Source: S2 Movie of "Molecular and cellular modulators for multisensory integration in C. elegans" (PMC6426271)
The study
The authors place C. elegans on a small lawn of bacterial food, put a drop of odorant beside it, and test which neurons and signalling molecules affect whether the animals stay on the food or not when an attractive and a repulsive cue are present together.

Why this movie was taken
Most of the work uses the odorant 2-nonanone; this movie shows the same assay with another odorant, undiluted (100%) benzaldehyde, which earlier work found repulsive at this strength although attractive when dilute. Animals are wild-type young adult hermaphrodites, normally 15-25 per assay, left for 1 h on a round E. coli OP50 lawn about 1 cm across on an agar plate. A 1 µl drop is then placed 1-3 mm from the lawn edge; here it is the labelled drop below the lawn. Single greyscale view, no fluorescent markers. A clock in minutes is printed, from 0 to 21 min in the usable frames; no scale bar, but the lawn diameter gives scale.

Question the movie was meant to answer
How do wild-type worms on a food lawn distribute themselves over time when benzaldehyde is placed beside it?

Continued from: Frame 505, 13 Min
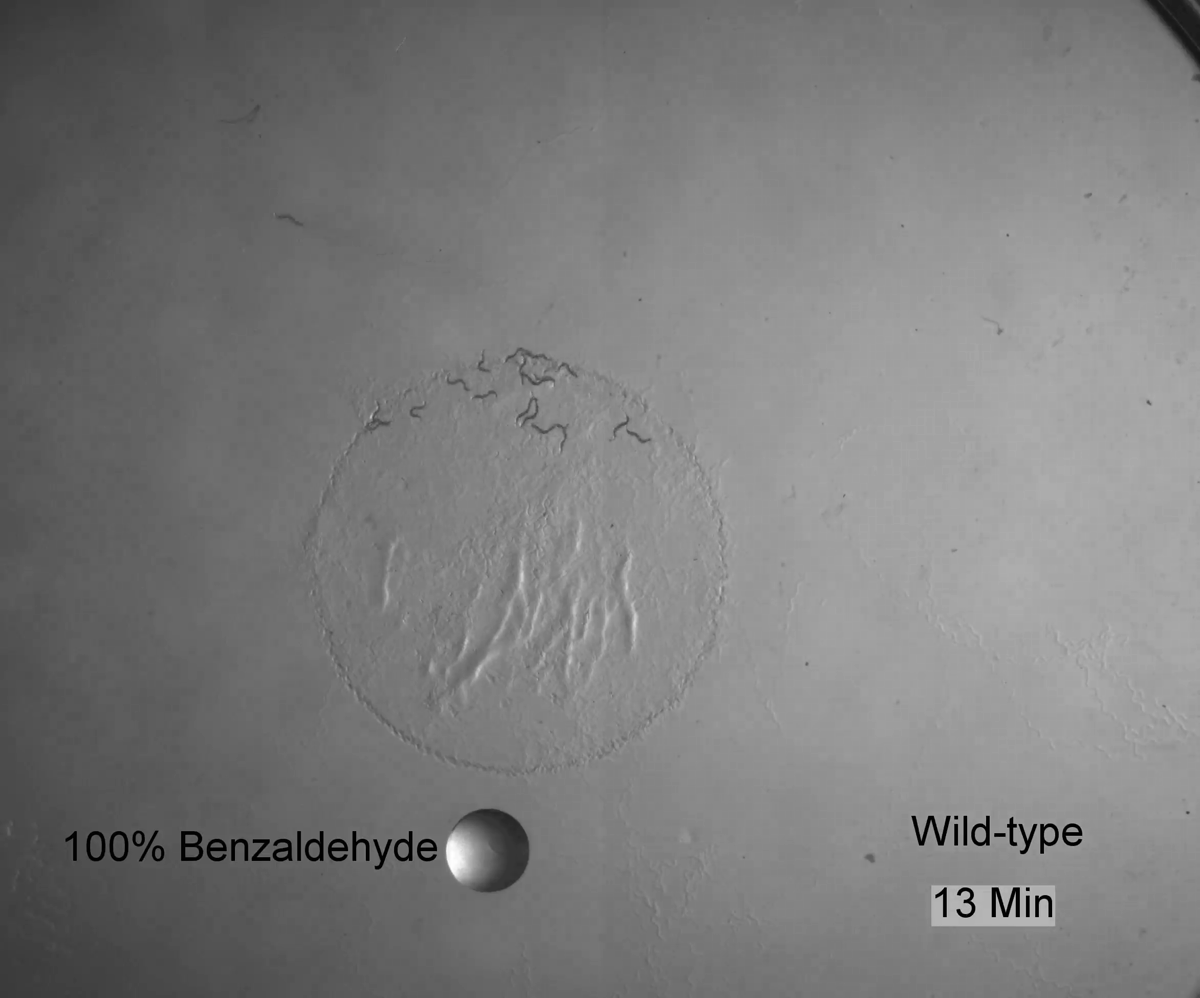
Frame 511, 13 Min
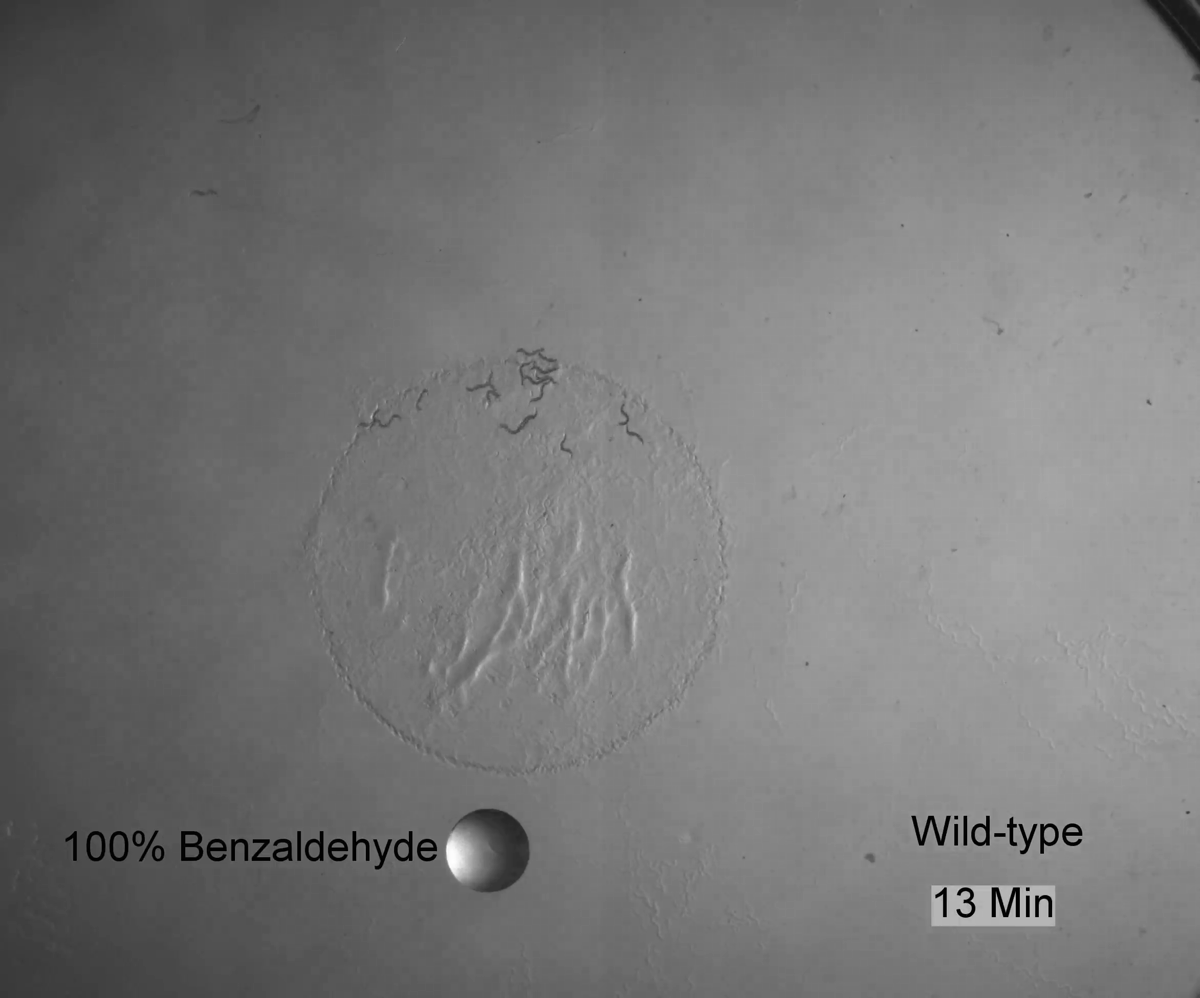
The second leaver keeps cruising away, while food still holds the rest. Within the same minute it runs about 2 mm more at a steady pace with no visible reversal, ending roughly 7 mm from the lawn. The run is still oblique: it gains little more than 1 mm from the benzaldehyde. This again fits suppressed turning, rather than precise steering, as what prolongs escape; loss of the bacterial slowing signal probably contributes.

On the lawn, the worms at the far rim draw into a tighter knot, one again lying partly outside, but none follows the leaver. The standard laboratory wild type normally aggregates weakly, because its highly active NPR-1 neuropeptide receptor suppresses social feeding. The knot is therefore more likely animals trapped between two turn-back signals, odour and food loss, than attraction to one another, though the movie cannot exclude social cues. The worm lying farthest inward edges only slightly toward the middle, so the avoided zone is unchanged.

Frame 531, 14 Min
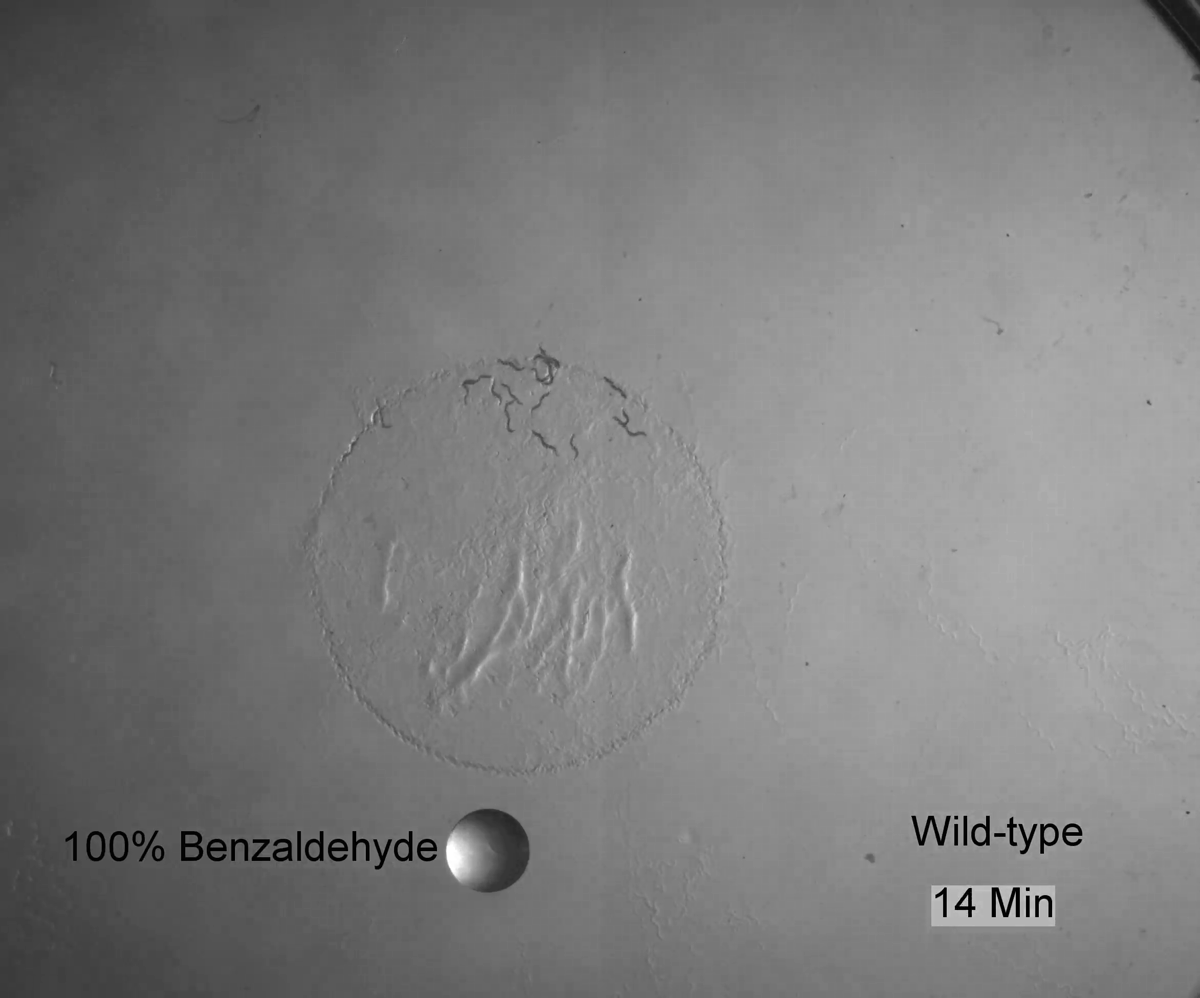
Food is still recapturing worms that cross the border, so leaving the lawn remains reversible at its first step. One animal from the far-rim knot went wholly onto bare agar, about half a millimetre out. It travelled along the border rather than away from the benzaldehyde, then rejoined the rim a little farther round, all within the minute. Probably losing bacterial contact triggered a turn before falling odour could sustain a run, unlike in the two leavers.

The knot meanwhile loosened to a few animals. Some of its neighbours now lie 1–2 mm inside the lawn, and worms from one side crept along the rim toward the farthest point. This dispersal supports the earlier view that the knot was crowding between two turn-back cues, not stable aggregation. No worm goes deeper than before, so the avoided zone still holds.

The second leaver has left its last position, but its further course cannot be followed reliably.

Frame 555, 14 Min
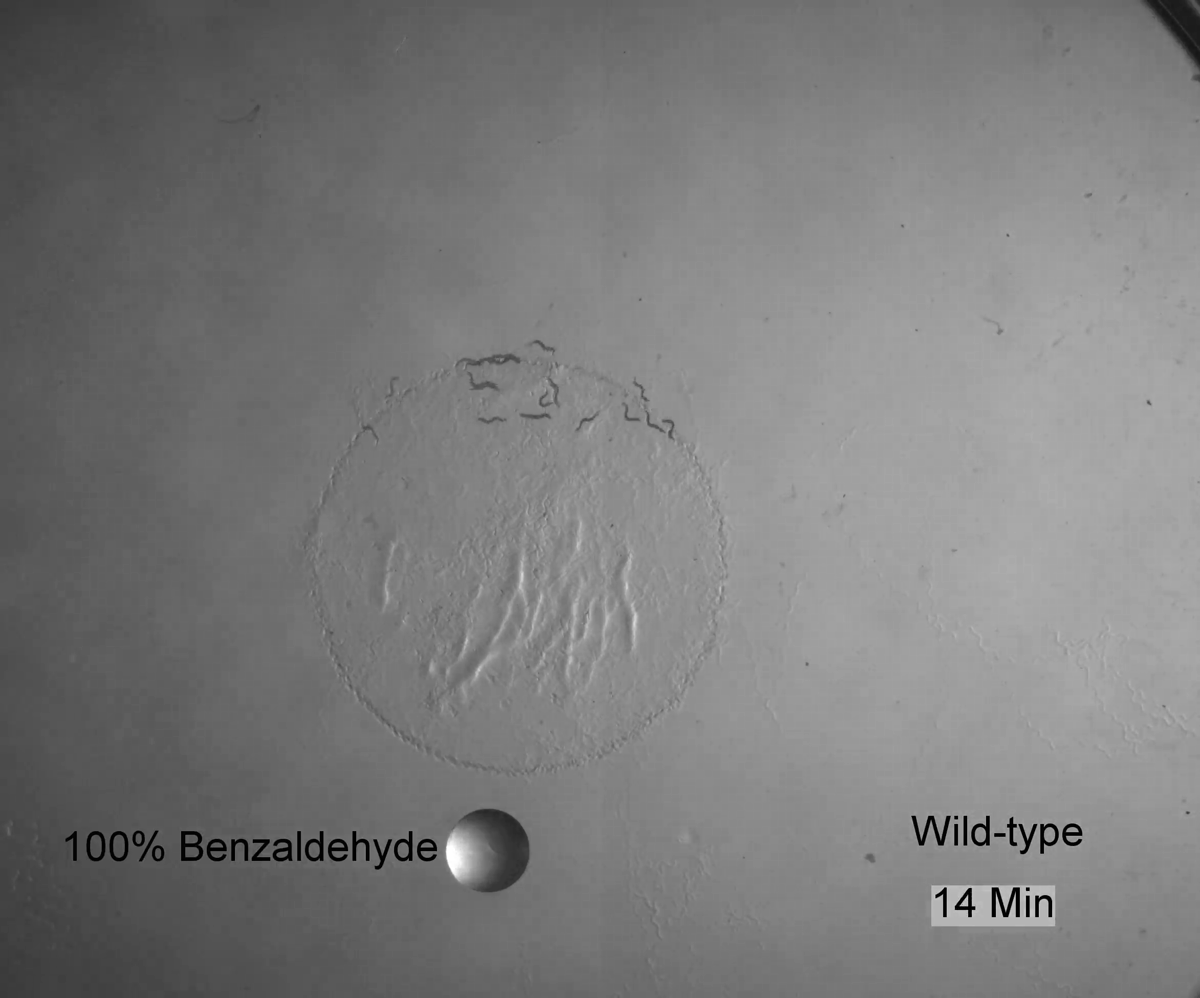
The two opposing cues are still confining the worms between them, and this interval shows turning back on the inner side of the far strip. The pair lying deepest, about 2 mm inside the far rim, lingered there. The inner animals then shifted outward, and the innermost worms now lie roughly 1.5 mm from that rim. Such a return is what a rise in benzaldehyde on heading inward should produce, probably through reversals driven by ASH, although one short shift could also be ordinary feeding movement.

At the rim, the knot has come apart again: several worms lie along the border, and others string down one side of it. That reshuffling again argues against stable aggregation. One animal slid from the rim onto bare agar and now lies wholly outside, about 0.4 mm out, its body nearly parallel to the border. Its position resembles the recent excursion that ended in return, so it has not yet committed to leaving. Another lies just beyond the border on one flank. Roughly seventeen worms still keep to the food or its edge.

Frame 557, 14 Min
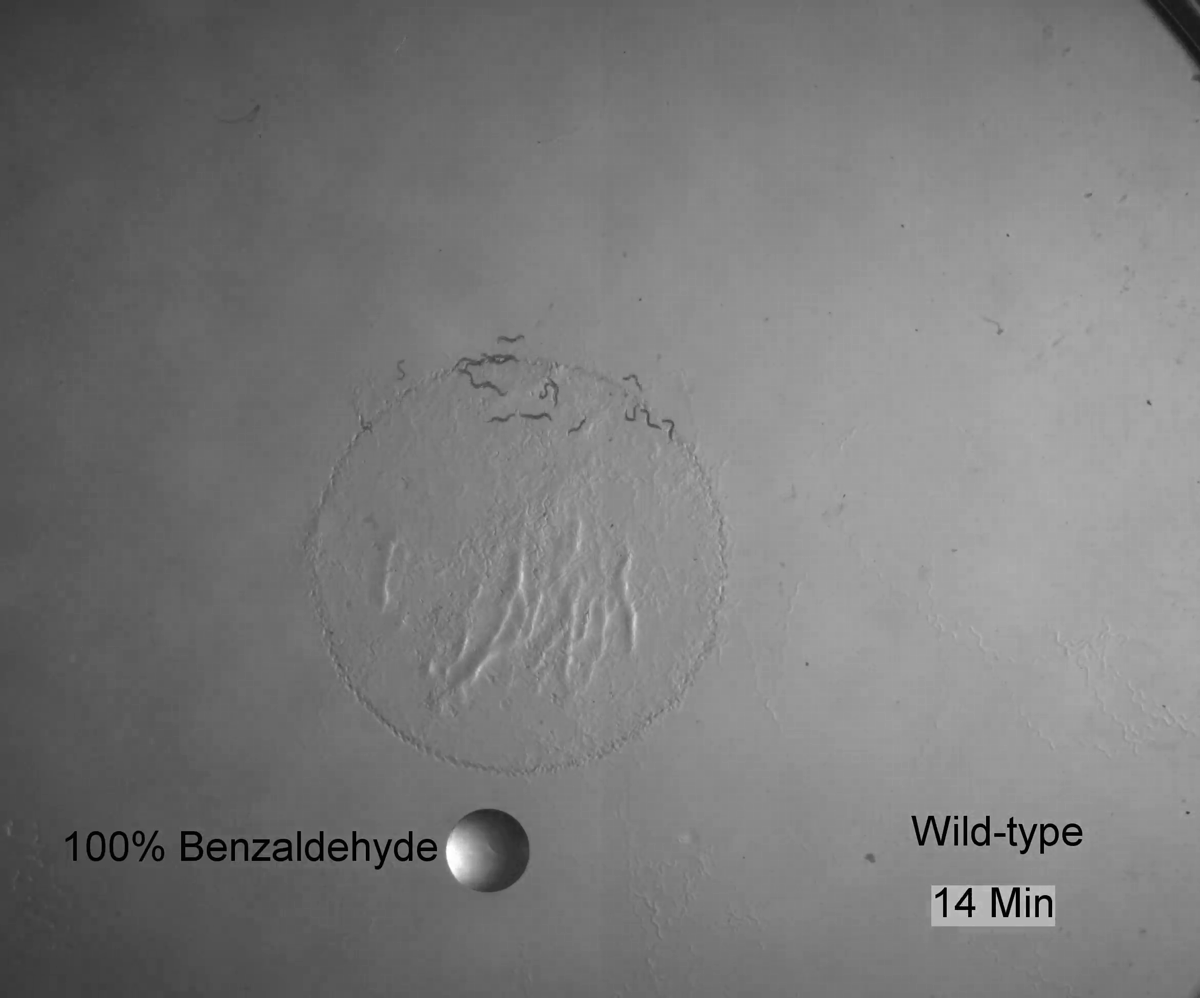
More worms are now testing the outer border at once, but food still holds them close, so rising pressure to leave has not yet produced another departure. The animal already off the lawn travels about 0.8 mm along the border and remains only about half a millimetre out. It has neither returned nor begun a sustained run like the two leavers. On one flank of the far strip, the worm already just beyond the border moves a little farther onto bare agar, its body bent into an S. On the other flank, another lies at or just beyond the edge.

Probably residual bacterial cues and the turn-back response keep these animals near the lawn while benzaldehyde discourages re-entry. Individual edge-testing could also coincide by chance. The inner worms barely shift, still about 1.5 mm from the far rim, and those along the border largely hold position, so the avoided zone is unchanged over this short interval.

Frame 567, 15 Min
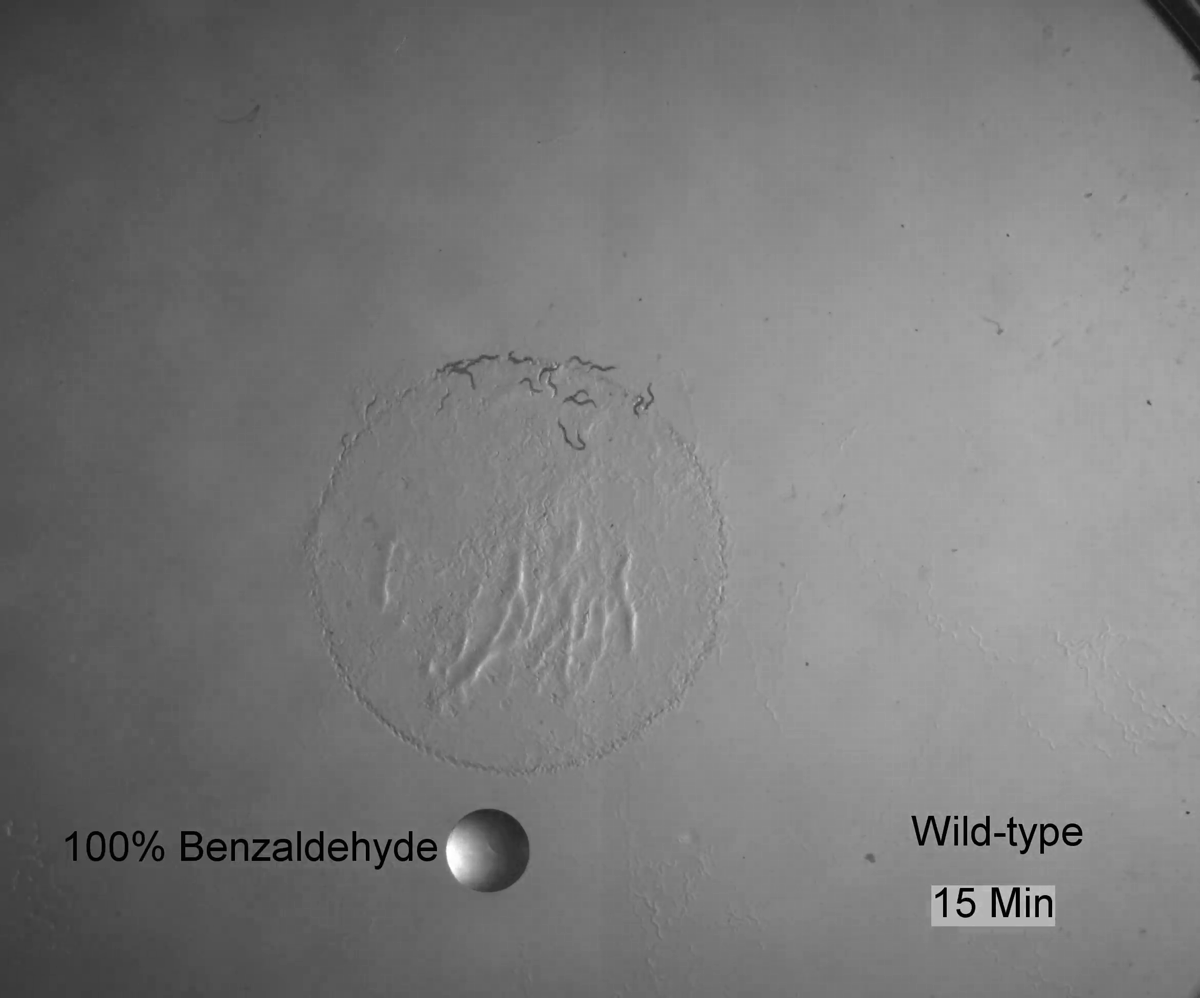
Food has recaptured the worms that were testing the outer border, so the several simultaneous excursions did not become a mass departure. The animal half a millimetre off the lawn turned inward and rejoined the rim early in the interval. The worm beyond the edge on one flank slid back along the border toward the farthest point, while the S-bent one on the other flank drew in to the rim, where it can no longer be followed reliably. Together these returns strengthen the view that losing bacterial contact triggers turning back, and that leaving needs an uninterrupted run. No worm is clearly loose on bare agar now, though one in the flank knot still straddles the rim.

On the inner side, two worms moved the other way and now lie about 2 mm inside the far rim, rather than 1.5 mm. The inner limit is therefore a fluctuating boundary, probably set by repeated sampling of odour and food, with no sustained return toward the benzaldehyde.

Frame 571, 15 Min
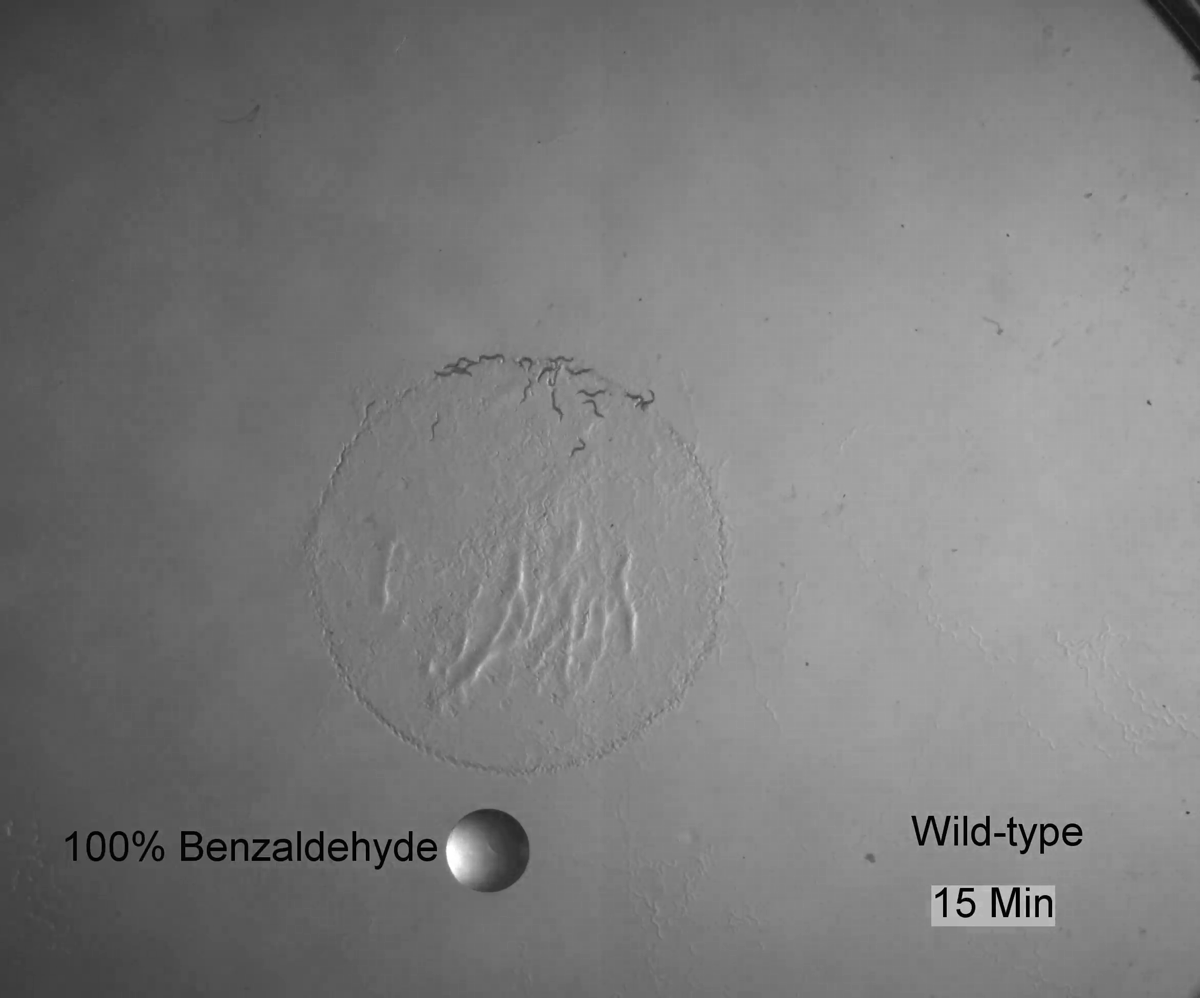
Food again retrieves a worm that crosses the border, while the benzaldehyde still keeps the group from spreading back inward. On one flank of the far strip, an animal left its neighbour at the rim and went wholly onto bare agar, about 0.6 mm out. By the end of the interval a worm was back at the rim beside that neighbour, and none remained loose outside. This is almost certainly the same animal, so the round trip adds to the evidence that losing bacterial contact triggers a turn back unless a sustained run takes over.

On the inner side, one of the two deepest worms probably moved outward to about 1 mm inside the far rim, while the other stayed near 2 mm. On the opposite flank, another edged inward by roughly half a millimetre. These opposite shifts suggest individual sampling, not a group response, and the avoided zone is unchanged. Several worms also drew together near the farthest point, probably a passing encounter, like the earlier knots.

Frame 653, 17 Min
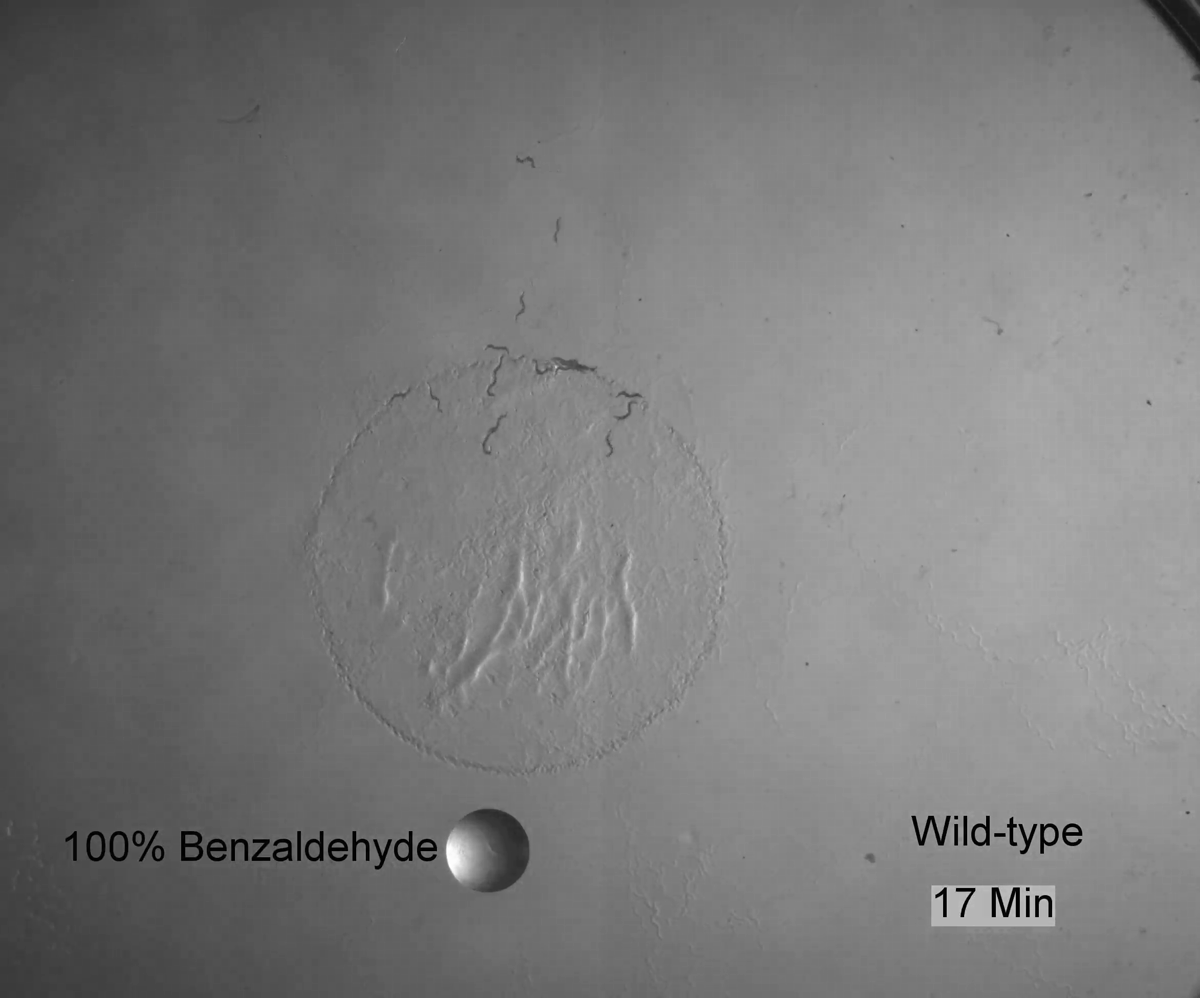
The balance is now tipping toward departure, with several worms leaving over about a minute instead of singly. Late in minute 15 three animals crossed the far rim together. One ran obliquely away from the benzaldehyde, was nearly 5 mm out early in minute 16 and soon left sight; the second got about 1.9 mm out, then curved back to the border, and the third returned at once. Another worm then crossed one flank and ran about 3 mm out. Meanwhile an edge-follower travelled nearly 6 mm around the far border, about 1 mm out, for some 40 s; then it reversed direction and ran outward. At 17 min these last two are roughly 5 and 3 mm beyond the rim, and a third worm has just come about 1.3 mm out. About a dozen animals remain on or at the food.

Edge-following is thus not always a prelude to return: it can tip into a sustained run. Longer exposure, building vapour, fading food retention or mounting stress from the odorant could explain the shift; undiluted benzaldehyde is harmful to worms at high dose (PMC7874617), but the movie cannot separate these.

Those remaining still avoid the near half. One crept down a side rim, but that flank later emptied; the deepest worm lies about 2 mm inside the far rim, so the inner limit persists.

